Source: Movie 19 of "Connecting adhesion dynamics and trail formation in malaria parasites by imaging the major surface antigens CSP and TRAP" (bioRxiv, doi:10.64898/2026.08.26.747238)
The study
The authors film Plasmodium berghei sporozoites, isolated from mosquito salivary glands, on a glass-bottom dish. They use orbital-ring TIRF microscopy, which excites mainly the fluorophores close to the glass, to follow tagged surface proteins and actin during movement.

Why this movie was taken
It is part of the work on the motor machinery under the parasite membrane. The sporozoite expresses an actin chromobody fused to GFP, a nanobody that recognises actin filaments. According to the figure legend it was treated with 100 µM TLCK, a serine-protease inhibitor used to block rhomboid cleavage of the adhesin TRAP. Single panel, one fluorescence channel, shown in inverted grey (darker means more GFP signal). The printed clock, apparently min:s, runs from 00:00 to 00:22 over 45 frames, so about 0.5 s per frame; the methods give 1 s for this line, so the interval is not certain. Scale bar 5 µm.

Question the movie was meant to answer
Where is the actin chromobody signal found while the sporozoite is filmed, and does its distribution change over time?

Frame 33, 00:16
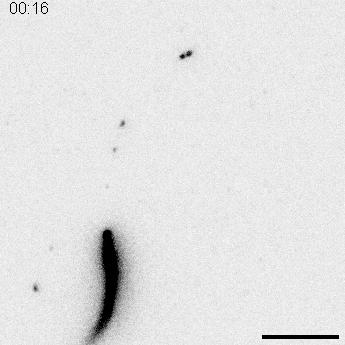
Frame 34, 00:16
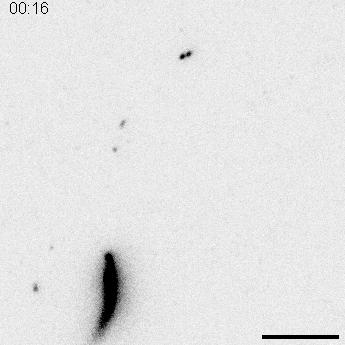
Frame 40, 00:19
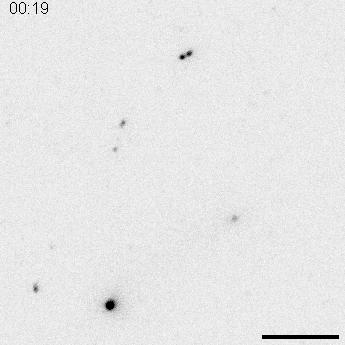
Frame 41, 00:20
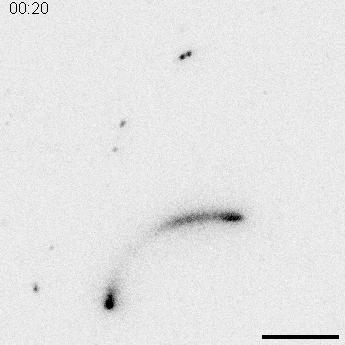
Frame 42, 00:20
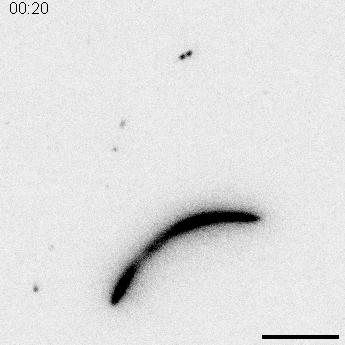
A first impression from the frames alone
A somersault over the rear adhesion may have reversed the cell's turning sense. Seen: the front points back toward the lower part of the field in frame 34. The contact shrinks to a stationary rear dot (frames 38-40), and the body returns pointing roughly the opposite way (frames 40-42). The landed crescent has its concave side facing about the same laboratory direction as in frame 1, but with front and rear exchanged, so a counterclockwise glider becomes a clockwise one. Inference: for a stiff crescent, swinging sideways around a vertical axis keeps the handedness, whereas tipping over the top onto the other face reverses it without any change in the pellicle. This gives a simple geometric route by which a firm rear adhesion could change turning direction. It competes with the notes' pellicle flexing, because a reversed bend was already visible in frames 28-34; roll about the long axis while raised would also work.

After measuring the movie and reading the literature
Malaria parasite reversed its bend before standing up
In one filmed cell, a drug-treated malaria parasite that had been circling counterclockwise stood up on its tail and landed bent for clockwise turning, but its bend had already reversed, front to back, while it was still on the glass, so the tip-over probably did not cause the switch.

The tests that would settle the cause (3D shape while raised, a flank mark, more reversing cells followed to landing) could not be run. What follows rests on one reversing cell filmed to landing.

A sporozoite is a crescent that normally circles counterclockwise on glass. In Movie 19 a TLCK-treated cell does so, then rises on its rear pole and lands bent the other way. The first reader proposed that tipping over the rear adhesion turned it onto its other face. The endpoints are right; the proposed cause is not supported.

Endpoints. Curvature is +0.087/um in frame 1 and -0.10 to -0.13/um in frames 41-45. In frames 38-40 only a fixed rear dot remains. The front tip touches 9.9 um away in frame 40, the cell briefly rests on both ends, then its whole side comes down. Heading changes by about 140 degrees. Clockwise travel is seen for only about three frame intervals.

Cause. The reversal comes before the lift. Between frames 18 and 34 curvature slides through zero, front first: front third at frame 25, middle at 28, rear at 32. The remaining contact in frame 34 has -0.12 to -0.135/um, and the landed cell in frame 42 -0.12 to -0.14. By the first reader's geometry, tipping that rigid, already reversed crescent over the top should have restored counterclockwise (inference).

Other movies. Movie 18 (TLCK) lifts onto a rear dot and lands on both ends without reversing, counterclockwise before and after. So handedness is kept in 2 of 2 completed pivots, only one involving a reversal. Untreated Movie 16 reverses its bend front to rear, then stands on its rear, but ends before landing; bend reversal therefore occurred in 1 untreated cell.

Against this reading. Glow round the dot switches sides between frames 37 and 39, consistent with passage near upright. The body is not rigid: curvature reaches about -0.19 in frames 43-44 and rises in Movie 18. Movie 18's front stays faintly visible for most of its lift, so its path may differ. The raised shape is unseen; a relaxed bend and a chance fall remain possible. Flexing and rolling are not separated.

Known or new. Fig. 7F stops at 14 s, before the lift, and text and supplement do not mention it. One-ended attachment, opposite-end contact and a flip onto one side are in print (PMC5438254), as are waving and flexing. What is left is the pre-lift reversal with a reversed landing, in one cell; the chirality paper most likely to cover it could not be opened.

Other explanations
- Over-the-top somersault reversed the turning sense (first reader; about 10%). For: reversed relative to frame 1; glow suggests passage near upright. Against: already reversed on the glass before lift.
- Reversed bend was transient, relaxed while raised, and the fall or roll of the standing arch chose CW again (about 17%). For: f40-41 show an arch on two ends that could fall either way; raised shape unseen; body visibly not rigid. Against: matching sign before and after; needs two changes.
- Front/rear misassigned or a second cell landing (about 2%). Against: continuous pivot dot, matching length, nothing left at the pivot.
- Display or mirror error (<1%): both senses occur within one movie.
A low-angle sideways sweep versus a steep swing is a sub-question of the best explanation and is undecided; the near-isotropic f38 glow leans against the low sweep.

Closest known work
PMC5438254 (LIMP, eLife 2017; opened at matching passages): nearest. Citing Hegge, attachment by front or rear end, then the opposite end, then a slight forward move and a flip onto one side. Same as frames 38-42 here and 99-103 of Movie 18. Left as possibly new: only the front-to-rear bend reversal before lift and the opposite turning sense on landing, in one cell.
PMC3406075 (TRAP cleavage-site mutants; opened): bending, flexing, waving and pendulum movement when TRAP shedding is blocked; no turning-sense reversal in the passages returned.
PMC12583564 (CSP repeats; opened): waving parasites attached at one end and flexing, citing Vanderberg 1974 and Hegge 2010; no handedness in the passages returned.
PMC12884444 (traction force; opened): circles 'mainly' CCW, chirality and dorsoventral polarity; no within-cell switch in the passages returned.
PMC8033522 (opened): chirality background only.
PMC4116596 (Kudryashev 2012, chirality): not in the open collection, unread; may discuss CW movement.
PMC11631758 (Toxoplasma gliding modes; abstract only): helical and twirling modes in a relative.

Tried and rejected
- Raised path from glow: direction in f37 and f39-40, but f38 near noise, so over-the-top and steep swing cannot be separated.
- Movie 18 curvature fit oriented by end brightness swaps ends in many frames; CCW sense and polarity were confirmed by eye from the direction of travel and log-scaled frames.
- Gain 3 views of Movie 18 blanked the signal; not used.
- Movie 16 curvature after frame 11 rests on under 4.5 um of mostly clipped body, gives both signs near zero, and is not used.
- Drift and a second cell considered and rejected.

